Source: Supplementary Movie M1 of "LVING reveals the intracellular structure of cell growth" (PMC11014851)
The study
The authors use label-free quantitative phase imaging, which measures dry mass, to follow small regions inside living cultured cells as they move and deform. The slope of mass over time in each region gives a local map of net growth or loss (LVING).

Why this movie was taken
It is part of the cell cycle experiments on untreated cells. The cells are most likely human RPE-1 carrying FUCCI reporters; the caption does not name the line, but the text lists RPE before MCF7 for movies M1 and M2. Left: growth map in colour (red positive, blue negative; colour bar -5 to 5 × 10^-4, unit not printed, pg/h in the related figure) over a grey image, presumably the phase image. Right: nuclear FUCCI fluorescence (red G1, yellow S, green G2). Maps were computed in overlapping 2 h windows, 100x objective. Printed clock 1 to 24 hr, apparently about 1 h per step. Scale bar 10 µm. The authors note errors when cell height changes strongly, as in mitosis.

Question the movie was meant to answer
Where inside the cell is dry mass gained or lost, and does the pattern differ between cell cycle phases?

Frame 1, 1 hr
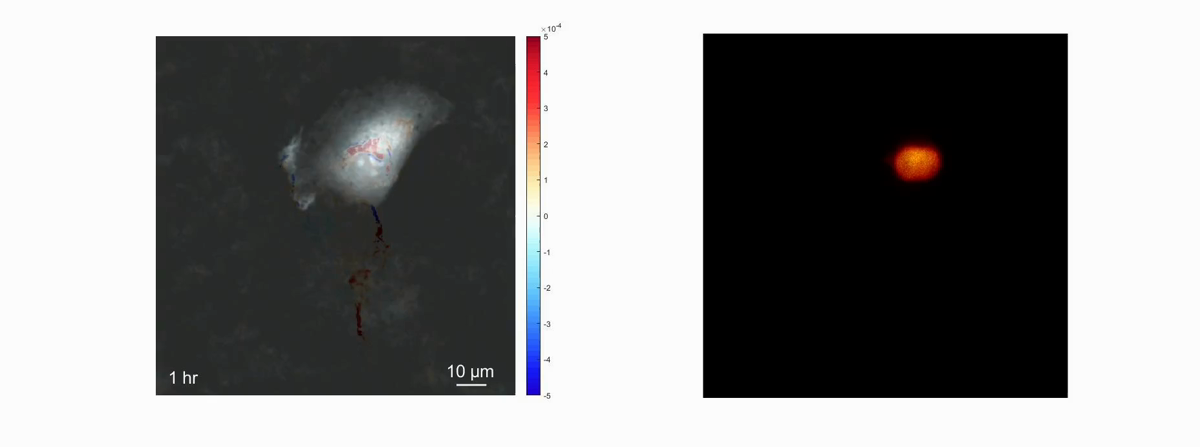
This is a single adherent cell, probably RPE-1, whose dry mass (mostly protein, with nucleic acid, lipid and sugar) reflects the balance of synthesis, degradation and transport. Ribosomes, built from subunits assembled in nucleoli, drive much of its growth. The experiment asks where mass rises or falls as the cell moves through its cycle. A local gain may mean synthesis or import from next door, so the map shows net change rather than biosynthesis alone.

The cell is in interphase, apparently late G1 or near S entry: the FUCCI signal fills one intact oval nucleus and is mostly the G1 reporter, shading toward overlap with the S/G2 reporter. Most mass sits in the thick centre, where dense round bodies within the nuclear area are probably nucleoli. The cell spreads into a thin lamella, with dense, ruffle-like folds along one side, suggesting an active actin-rich edge.

Net gain is patchy and runs along one margin of the nucleus, partly over it and partly in the cytoplasm beside it; narrow rims of loss flank it, so nuclear shift or rotation could contribute. The strongest values lie along a thin line beyond the body, loss nearest the cell and gain farther out, where no process is visible. Because each map spans 2 h, mass passing through that ground within the window, or tracking error, is likelier there than synthesis.

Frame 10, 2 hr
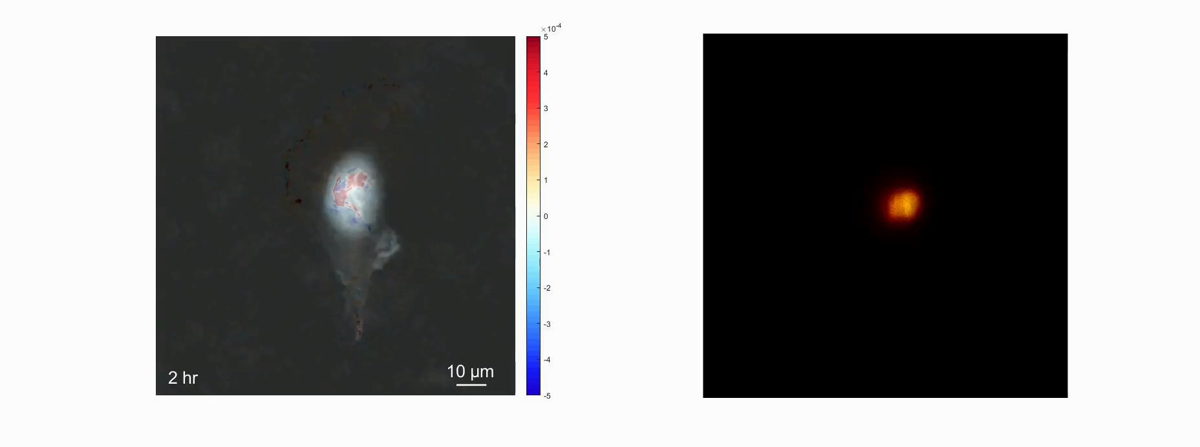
The cell has given up its broad lamella and repolarised, probably through actomyosin contraction and release of adhesions on the abandoned side. Its body is now a compact, probably thicker oval, and its nucleus has moved roughly 14 µm toward the line of strong values seen at 1 hr. A thin, tapering process now occupies that path, with ruffles beside its base, so it is probably the new front, although a single step cannot prove direction. The gain on that path at 1 hr therefore most likely recorded cytoplasm arriving within the 2 h window.

Net gain is now almost wholly in the cytoplasm beside the nucleus, with loss patches beside it and toward the process. That fits continued central growth, but the rounding and displacement could also produce such pairs. Faint values along the vacated edge probably reflect withdrawal.

The nucleus looks smaller in projection and notched, suggesting that it is squeezed or folded. Its FUCCI signal shifts slightly toward reporter overlap, consistent with approaching S phase, though compaction also concentrates the signal.

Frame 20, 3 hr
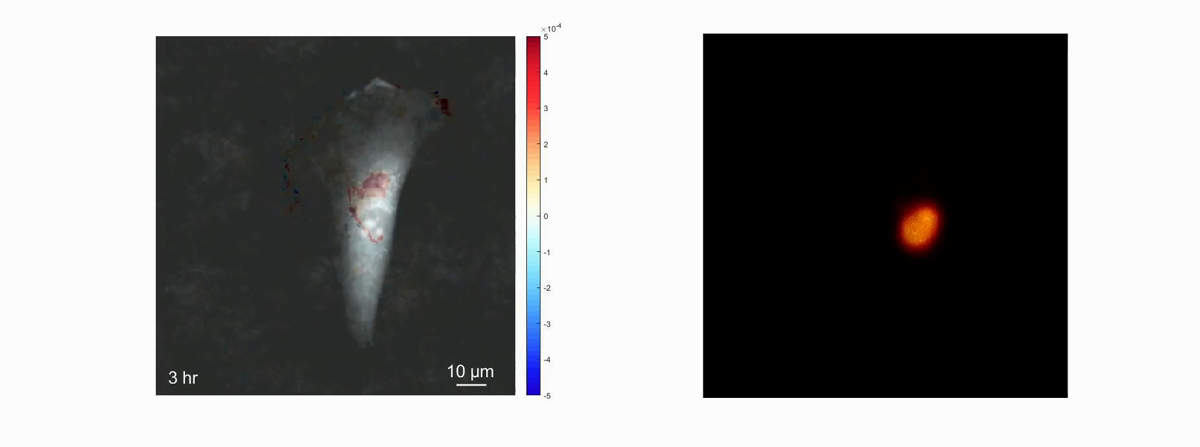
The cell has respread, reversing the compact state of the previous hour. A broad, thin lamella with a ruffled edge now reoccupies the vacated side, probably through actin polymerisation and new adhesions, while the opposite process has filled with cytoplasm into a long, dense taper. This corrects my earlier reading: the taper now looks more like a tail than a new front, and the lost lamella was a temporary withdrawal.

The nucleus has moved about 9 µm toward the tail and relaxed into a smoother, larger oval with distinct probable nucleoli. Its FUCCI signal is more even and no closer to reporter overlap, so the earlier shift probably owed much to compaction; S-phase entry remains unproven.

Net gain now sits mainly beside the nucleus on its lamella side and along one nuclear flank, with little loss nearby. Perinuclear synthesis could contribute, but cytoplasm filling in behind the displaced nucleus could too. The strong gain at the lamella's corner probably reflects protrusion or tracking error.

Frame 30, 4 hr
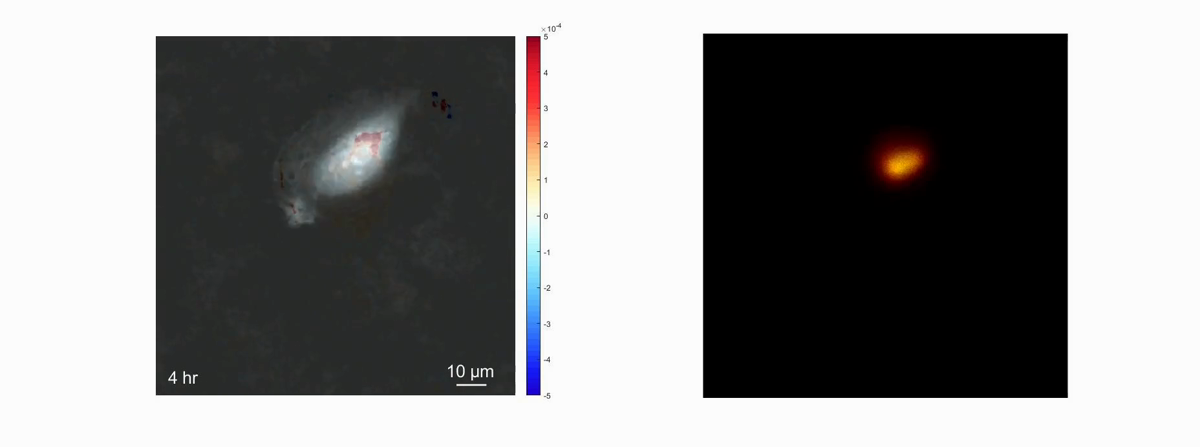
The cell has pulled in its long taper, supporting the tail reading: the rear has probably lost its adhesions and been drawn forward by actomyosin contraction. Its cytoplasm is now gathered into a compact, tilted oval, with the nucleus carried roughly 20 µm out of the former tail region. A thin, curved lamella remains along one flank, ending in a dense, ruffled patch that is probably actin-rich, while the opposite end narrows to a short point. The cell seems to be migrating by alternating spreading and retraction.

Net gain persists as a patch at the end of the nuclear region away from the withdrawn tail. Its recurrence through such a large shape change favours some perinuclear growth, but the 2 h windows overlap and thickening could contribute. The vacated area shows no strong loss, as expected if tracking follows moving material.

The nucleus is more compact again and its FUCCI signal is more yellow, echoing the compact state at 2 hr, so S-phase entry remains unproven.

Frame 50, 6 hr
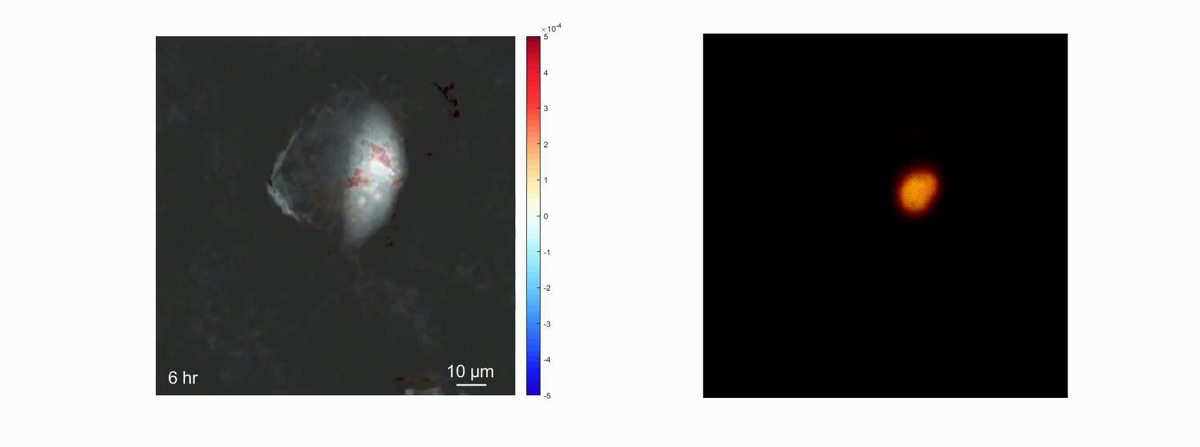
The cell switches its leading edge twice. It first stays compact and pushes a ruffled protrusion from its pointed end while the lamella on the opposite flank fades; by 6 hr it has withdrawn that protrusion and spread a broad, thin fan on the original side. The body lies along the fan's rear as a thick crescent, a typical migrating shape. Competing actin-rich fronts probably explain the reversals, with the fan leading for the moment.

The nucleus stays compact until 5 hr, then becomes larger and rounder as the cell flattens. Its FUCCI signal, most yellow at 5 hr, returns to orange, so the shift again tracks shape rather than S-phase entry.

Net gain persists beside the nucleus, toward the pointed end and along one flank, now as two patches. Since the 4 and 6 hr windows should barely overlap, this strengthens the case for perinuclear growth, though mass flow remains possible. Scattered strong values near the withdrawn protrusion probably reflect edge motion. The edge of another cell has just appeared at the field border.

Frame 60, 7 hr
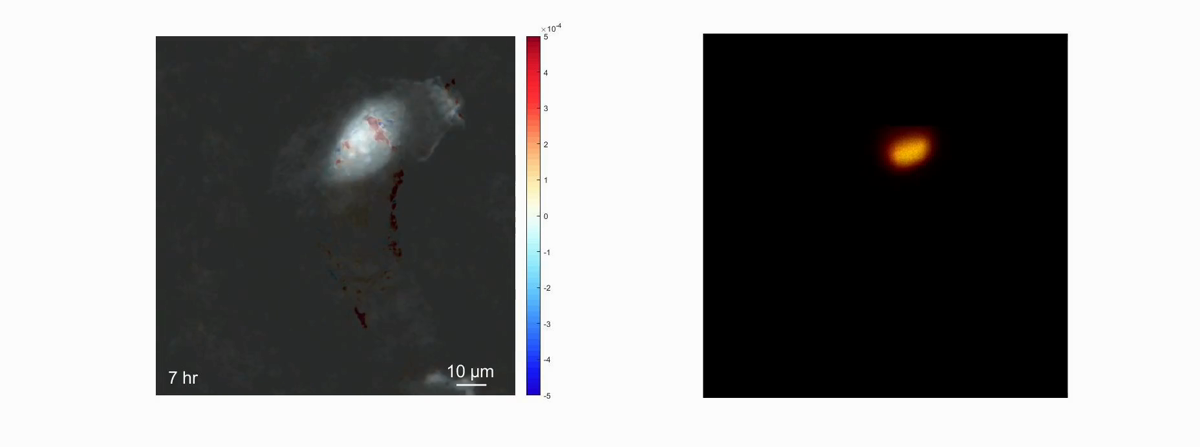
The cell reverses front again, so neither of its competing fronts holds for long. Its broad fan has collapsed to a faint veil, and a ruffled, probably actin-rich protrusion now extends from the opposite end, back to where the earlier one was withdrawn. The body has contracted into a dense oval, and the nucleus has moved about 14 µm away from the former trailing end. Actomyosin contraction with loss of rear adhesions probably drives this.

Two net-gain sites persist, a larger patch on the nucleus's protrusion side and a smaller one on the opposite flank. Their similar placement through another reversal favours perinuclear growth, although thickening could add to it. Strong gain is also strung along ground outside the body, near the former rear. With a 2 h window it could mark cytoplasm moving through that ground as well as tracking error, but not local synthesis.

The FUCCI signal turns yellower as the nucleus compacts. Concentration should raise both reporters together, but the G1 reporter fills the display range in every frame, so rescaling between frames may explain the shift; S-phase entry remains unproven.

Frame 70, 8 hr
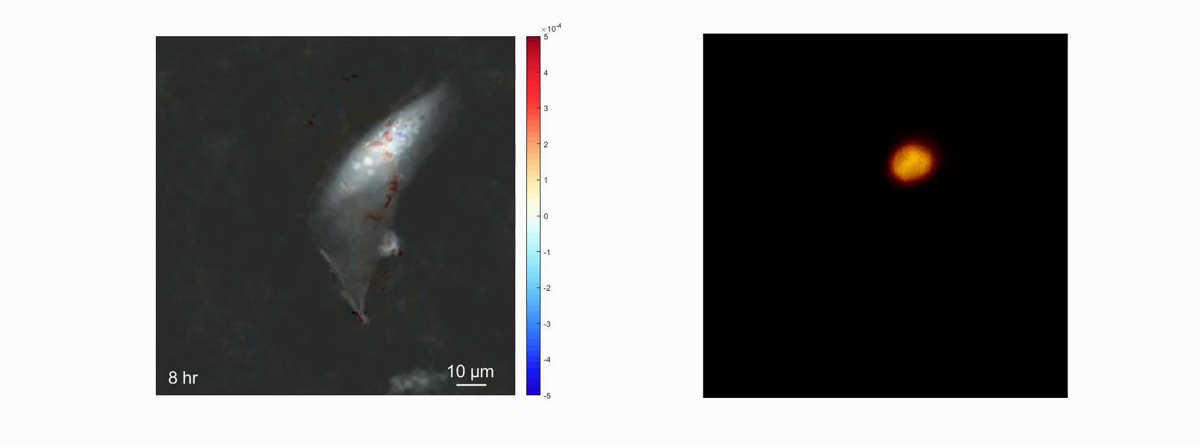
The cell reverses front again. It has withdrawn the ruffled protrusion, leaving a smooth, dense taper, and spread a thin lamella from the opposite side into the area vacated at 7 hr. The lamella is probably built by actin polymerisation. Its straight edges converge on a pointed tip, suggesting a corner held by adhesion under tension, while a dense knob on one margin is probably a ruffle or bleb.

The new lamella now covers most of the sites of strong gain that lay outside the body at 7 hr, including its tip. That signal therefore most likely recorded cytoplasm arriving within the 2 h window.

Net gain stays at the nuclear margin toward the taper, even though that side has changed from front to probable rear. This favours perinuclear growth over flow toward the front, although adjacent loss suggests some local redistribution. The opposite flank's gain is fainter. The nucleus relaxes into a rounder shape, about a quarter larger in projection, yet its FUCCI signal keeps the same reporter balance. Colour has not followed shape this time, which hints at a slow rise of the S/G2 reporter beneath the shape effects.

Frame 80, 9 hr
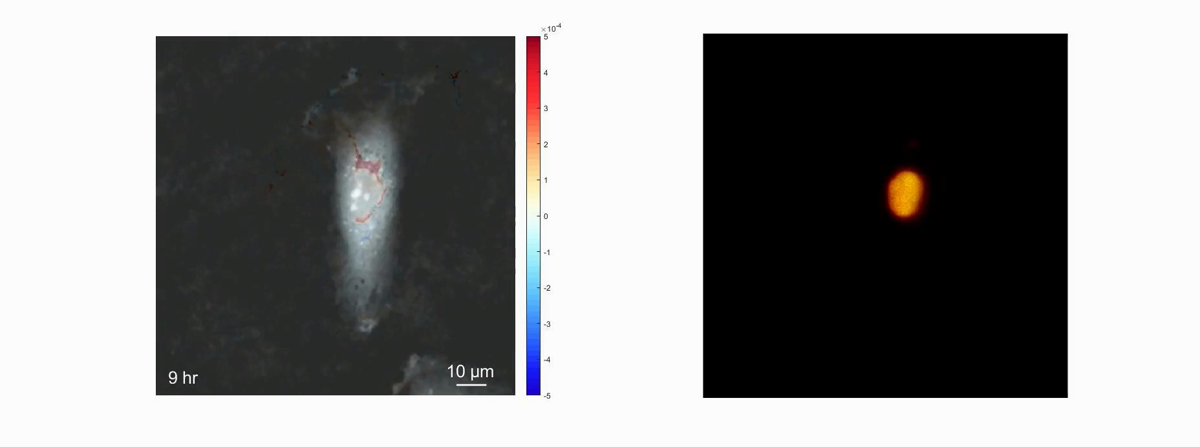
The cell probably reverses front again: the lamella of 8 hr has narrowed into a dense taper with a small knob at its tip, while a faint veil with ruffle-like folds now extends beyond the opposite, formerly tapered end. Contraction of the old lamella with new actin-driven spreading opposite would explain this, though the veil could instead be membrane left as that end withdrew. The nucleus has shifted about 10 µm toward the new taper and turned to lie along the cell's long axis, as expected in a spindle-shaped cell whose cytoskeleton squeezes it lengthwise. Another cell's ruffled edge, at the field border since 6 hr, has advanced to within about 20 µm of the taper's knob, without contact.

Net gain persists at the nuclear end facing the veil, but now also curves along one nuclear flank to the opposite end, with faint loss toward the taper. This suggests growth around the nucleus, yet a band following its margin could also come from nuclear turning.

The FUCCI signal remains orange and nuclear, with no clear progress toward S phase.

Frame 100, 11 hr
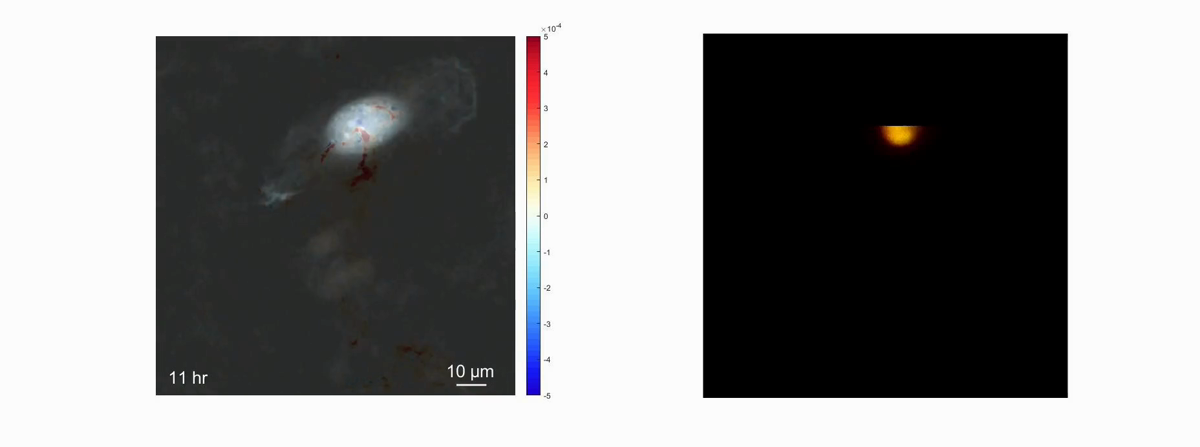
The cell draws in its long tail and contracts into a compact oval, probably by releasing its rear adhesions and pulling with actomyosin. Withdrawal came late: at 10 hr the taper was thinner but still extended, while a ruffled protrusion grew from the flank near the veil and the neighbour's edge drew back. By 11 hr the taper is gone and the body has moved about 20 µm toward the veil, which favours the veil as the 9 hr front. Two thin lamellae with ruffled, probably actin-rich edges now pull the cell along a new, tilted axis, with neither clearly dominant.

Net gain held both nuclear ends through 10 hr, supporting perinuclear growth. It now splits into a thin arc and a patch facing the lost tail, with faint central loss that thickening could produce. Strong gain continues beyond the body along the tail's path. The tail's withdrawal alone should not add mass there, so cytoplasm returning within the 2 h window or tracking error is likelier than synthesis.

The FUCCI signal is cropped straight across, so nuclear size is unreadable; its visible part remains orange-yellow, without clear S-phase entry.

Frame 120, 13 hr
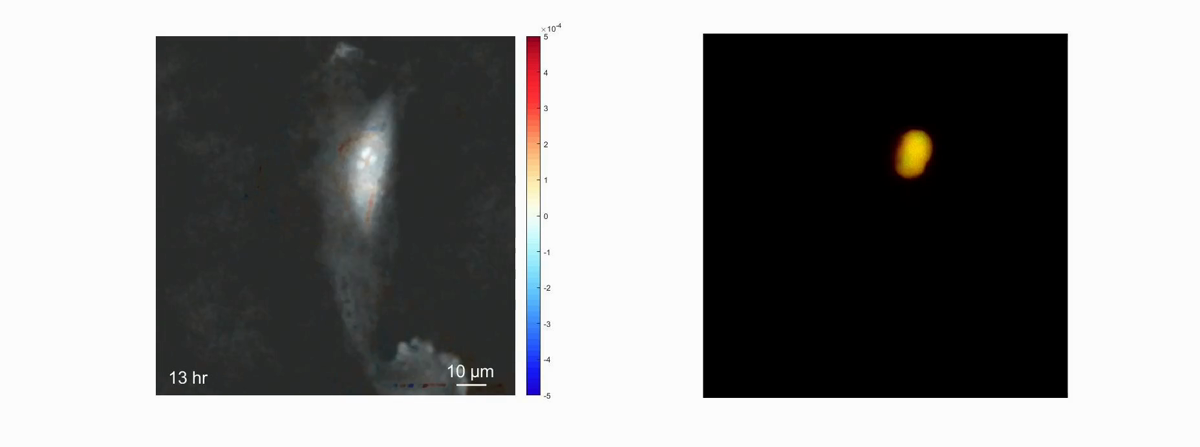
The cell spreads back over ground it had left, then swings its body onto a new axis. By 12 hr a broad, probably actin-driven lamella has fanned out along the old tail's path while the oval body stretches into a spindle, and the neighbour's edge re-enters the field. By 13 hr the fan has narrowed into a long process that reaches the neighbour, which has advanced with a lobed, ruffled or blebbing edge. The nucleus turns with the body, probably under cytoskeletal tension.

The lamella fills much of the site of strong outside gain at 11 hr, so that gain most likely recorded incoming cytoplasm within the 2 h window.

Gain hooks from nucleus to lamella base at 12 hr, then lies as an arc at one nuclear end and a streak at the other. This again fits perinuclear growth, though nuclear turning could shape it.

The whole nucleus, now visible, shows its strongest reporter overlap without obvious shrinkage, suggesting S-phase entry if this persists.

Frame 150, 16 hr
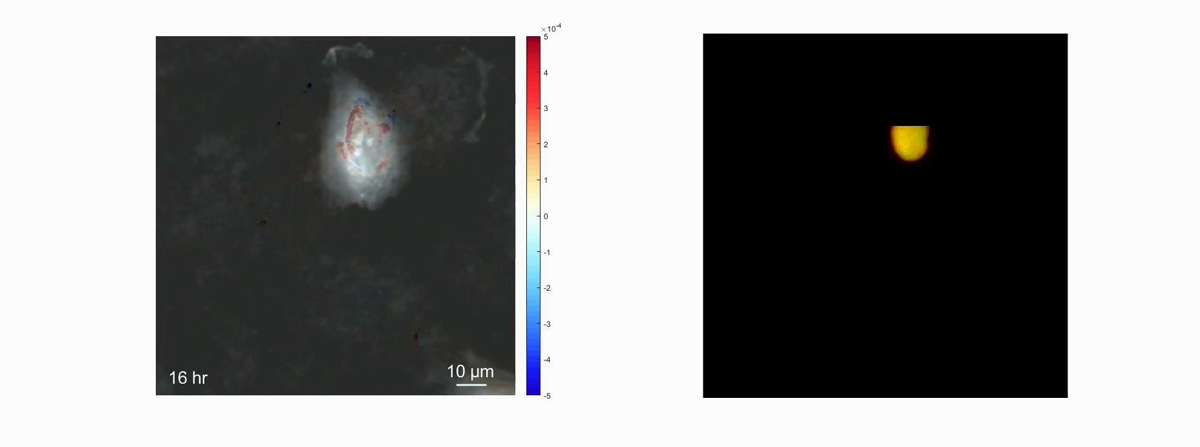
The cell meets its neighbour and then both draw apart, which looks like contact inhibition of locomotion, though the reversals seen before contact mean coincidence is possible. By 14 hr the neighbour has spread up to the process's tip, while the process thins and a ruffled lamella opens on one flank. By 15 hr the neighbour has withdrawn, and a fine strand toward it is probably a retraction fibre. By 16 hr the process is gone, the body is a broad teardrop, the nucleus has moved roughly 9 µm away, and a faint, ruffle-edged lamella spreads on the far side.

That lamella covers ground near a strong gain at 15 hr, again suggesting arriving cytoplasm. Gain sits at both nuclear ends at 14 hr, then along the flanks with loss between, favouring perinuclear growth alongside redistribution during rounding.

Reporter overlap slips back toward orange at 14 hr, even in a narrower nucleus, then returns by 16 hr. Compaction alone therefore does not explain it, and S-phase entry stays provisional.

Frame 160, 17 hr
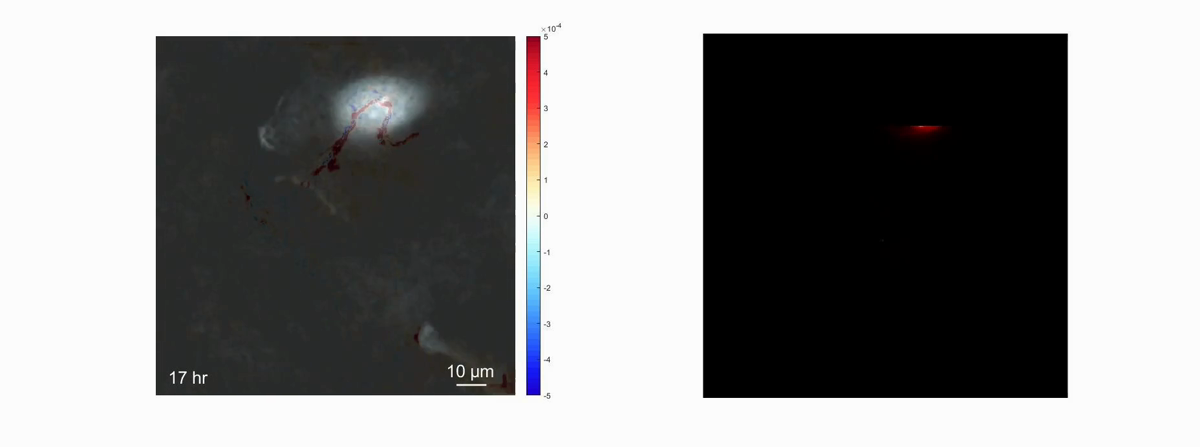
The cell reverses again: it drops the far-side lamella of 16 hr and contracts its teardrop body into a dense, smooth oval, centred roughly 15 µm farther along toward its former narrow end. Rear release with actomyosin contraction probably drives this. A faint veil with a ruffled, probably actin-rich tip now spreads on the opposite flank, and thin folds remain near vacated ground, either a second lamella's edge or membrane left behind. With these sheets still out, this looks like another migratory contraction rather than mitotic rounding. The neighbour sends a blunt process back into view, without contact.

Net gain arches around the dense centre but continues as strong tracks outside the body. That continuity weakens its value as evidence for perinuclear growth; cytoplasm crossing that ground within the 2 h window, or tracking error during the fast shift, could produce such tracks.

The nucleus lies almost wholly beyond the fluorescence crop, so the remaining red sliver is not evidence of a return to G1, and S-phase entry stays provisional.

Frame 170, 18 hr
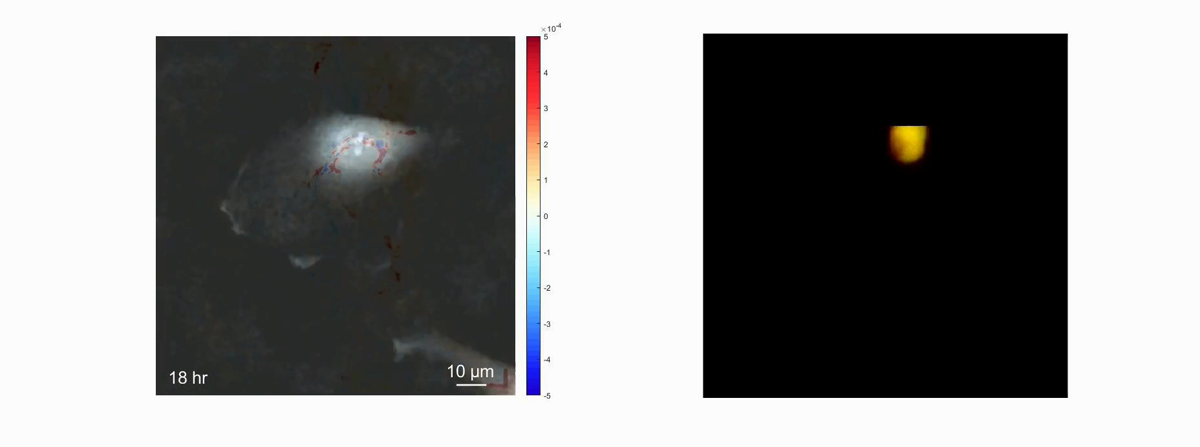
The cell moves back out of its contracted state in the direction of the 17 hr veil, which was therefore a real front. The veil has become a broad lamella, its ruffled edge probably driven forward by actin polymerisation. The dense body has followed by roughly 14 µm and tapers to a short rear point. The lamella now reaches past the thin folds of 17 hr, with new folds farther out, so those were more likely an advancing edge than membrane left behind. The neighbour extends farther into view without contact.

Net gain still arches around the nuclear region and has travelled with it, restoring some support for perinuclear growth, although the windows overlap and flanking loss suggests redistribution. The body now covers much of the 17 hr outside tracks, which therefore probably recorded arriving cytoplasm.

The visible part of the nucleus, still cropped, shows strong reporter overlap. This recurrence since 16 hr makes S phase likelier.

